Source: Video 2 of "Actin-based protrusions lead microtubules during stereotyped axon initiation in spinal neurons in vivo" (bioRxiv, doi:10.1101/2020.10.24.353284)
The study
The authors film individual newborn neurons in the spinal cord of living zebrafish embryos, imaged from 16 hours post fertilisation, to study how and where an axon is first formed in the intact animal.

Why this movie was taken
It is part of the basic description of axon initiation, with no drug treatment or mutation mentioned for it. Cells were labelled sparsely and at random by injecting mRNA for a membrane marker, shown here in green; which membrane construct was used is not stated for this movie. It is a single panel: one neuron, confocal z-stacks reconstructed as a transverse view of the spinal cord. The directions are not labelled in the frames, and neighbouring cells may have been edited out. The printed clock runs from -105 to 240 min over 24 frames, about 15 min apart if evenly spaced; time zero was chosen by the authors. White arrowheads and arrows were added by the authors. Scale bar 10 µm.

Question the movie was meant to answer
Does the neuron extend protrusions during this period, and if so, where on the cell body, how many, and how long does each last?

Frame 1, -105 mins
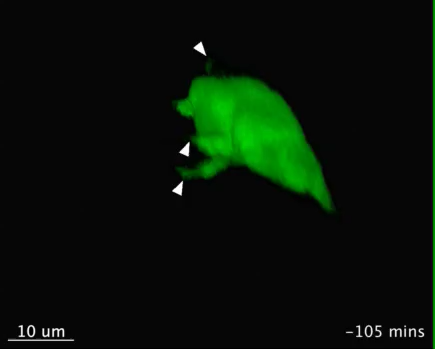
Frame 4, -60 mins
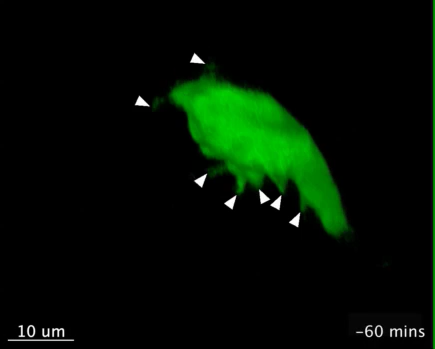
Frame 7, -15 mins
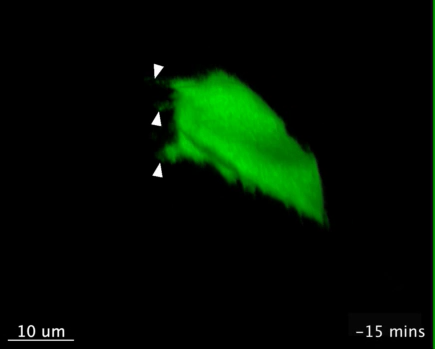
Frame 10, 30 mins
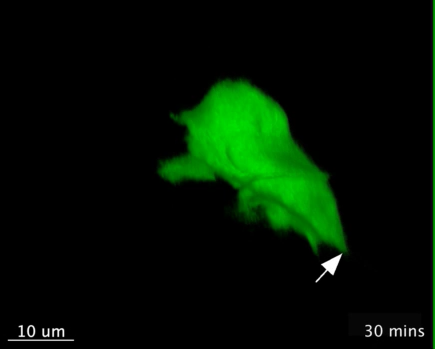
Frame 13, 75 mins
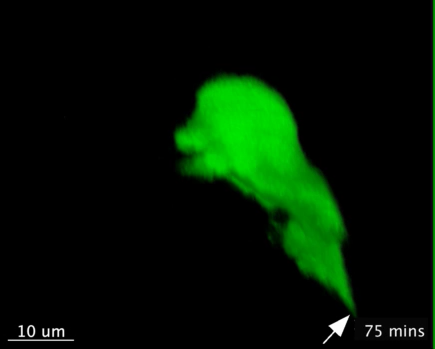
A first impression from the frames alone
Many short-lived protrusions elsewhere, but the axon arises from one different pole. Frames: up to seven marked protrusions appear at once (-60 min), mostly at the blunt end and concave flank, and most are gone in one or two frames. None of these, including the longest (about 8 µm), becomes the axon, which grows from the tapered pole. This differs from culture-like competition, where one of several similar neurites is selected. Inference: site choice and general protrusive activity may be separately controlled. This is one cell.

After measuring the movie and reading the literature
Axon comes from one pole, not earlier protrusions
In this one newborn zebrafish spinal neuron, many short-lived protrusions appear in several directions before the axon forms at one end of the cell body, which is what the authors made this movie to show, although that end also makes brief protrusions beforehand.

The test that the reader's main inference needs, changing protrusions locally and following the axon site, cannot be run on these movies and is not in the parts of the paper I read. What can be checked is the description, and it is right in outline.

After a newborn spinal neuron lets go of its apical and basal attachments it goes through a restless phase. In this one cell the authors' arrowheads mark up to seven short protrusions at once, at -60 min. My segmentation finds protrusions away from the tapered pole in 7 of 8 frames, in changing positions. The axon then extends from that pole.

Several measurements go against the clean version. The pole protrudes too, in 6 of 8 frames, though part of this is the tapering tip. A faint unmarked filament about 6 um long leaves it at -30 min and is gone or about 2 um by -15 min. The 8 um protrusion elsewhere was not reproduced; I measure 4-6 um. Lifetimes cannot be given at 15 min sampling. Protrusions away from the pole do not decline steadily before 0 min in this cell, and some blunt-end ones continue afterwards.

Four of four other untreated cells look similar by eye. In the one filmed every 2 min, protrusions away from the axon side fall from 1.25 to 0.60 to 0.24 per frame across initiation, while the axon side remains active. This matches the authors' account: protrusions in many directions, gradually restricted to the baso-ventral side, then one stable protrusion. Axon position was plotted in 86 cells, F-actin settles there beforehand in 14 of 15 cells, and the site stays ventral without laminin. These are the paper's counts, not mine.

The contrast with selection among neurites in culture is in the Discussion and in the published version, PMC9638849. The 2019 paper, PMC6584357, already reported the filopodial phase in 23 of 27 cells and that axons never came from an existing protrusion.

Separate control of site choice and protrusive activity is untested. Under nocodazole, 22 of 40 non-axonal protrusions lie in the same baso-ventral quadrant, so a shared cue with selective stabilisation fits as well. Local choice among filopodia inside the axon pole also remains open and needs faster imaging. Verdict: real in outline, corrected in detail, and already the headline of this movie.

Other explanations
1. Local selection: many filopodia form at and near the pole and one, or a merged group, is stabilised. For: pole protrusion at -90 min, filament at -30 min, axon-side activity throughout Video 10. Against: the -30 min filament is gone or shortened by -15 min, and the axon base is broad. About 40%, compatible with the main explanation; not resolvable at 15 min.
2. Culture-like competition among equivalent neurites all round the cell. Against: axon site strongly baso-ventral in 86 cells; 0 of 5 untreated cells viewed grow the axon from an apical-side protrusion. About 3%.
3. Inherited geometry: the tapered pole is a remnant of the basal end. For: tapered from frame 1. Against: long basal processes are reported as fully retracted first. About 20% as a contributor; not testable here.
4. Rendering or masking artefact. Against: contiguous structures, also in independent movies. About 2%.

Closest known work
Nearest: PMC9638849 (opened in passages), the published version: same cell, same claim, same culture contrast; axon 'much larger and more stable' than the filopodia.
PMC6584357 (opened in passages): same neurons; filopodial activity rises after process retraction and diminishes before axon formation in 23/27 cells; 'axons never differentiated from an existing cellular protrusion'. Focus is on the long basal protrusions.
PMC3087191 (opened in passages): retinal ganglion cells, axon directly from the basal side without a multipolar stage; laminin cue.
PMC13538037 (opened in passages): cortical and cultured neurons, one neurite selected by actin waves; the contrasting mode.
PMC1636330 (title and opening only): retinal ganglion cell polarisation in vivo.
Left as new: nothing beyond details (the unmarked pole filament in one cell; protrusion counts by side in Video 10).

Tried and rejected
Lifetimes per protrusion in the main movie: not possible (15 min sampling, cell reshaping). 'No protrusion at the pole': tested and rejected. 'Restriction before 0 min' in the main cell: not seen in counts, but seen in Video 10. Video 10 counts use a fixed lower sector (270-335 degrees), include the tapering tip, and one 9.2 um residue appears at the low threshold only. Figure and movie clocks before 0 min were not reconciled and no claim rests on them.

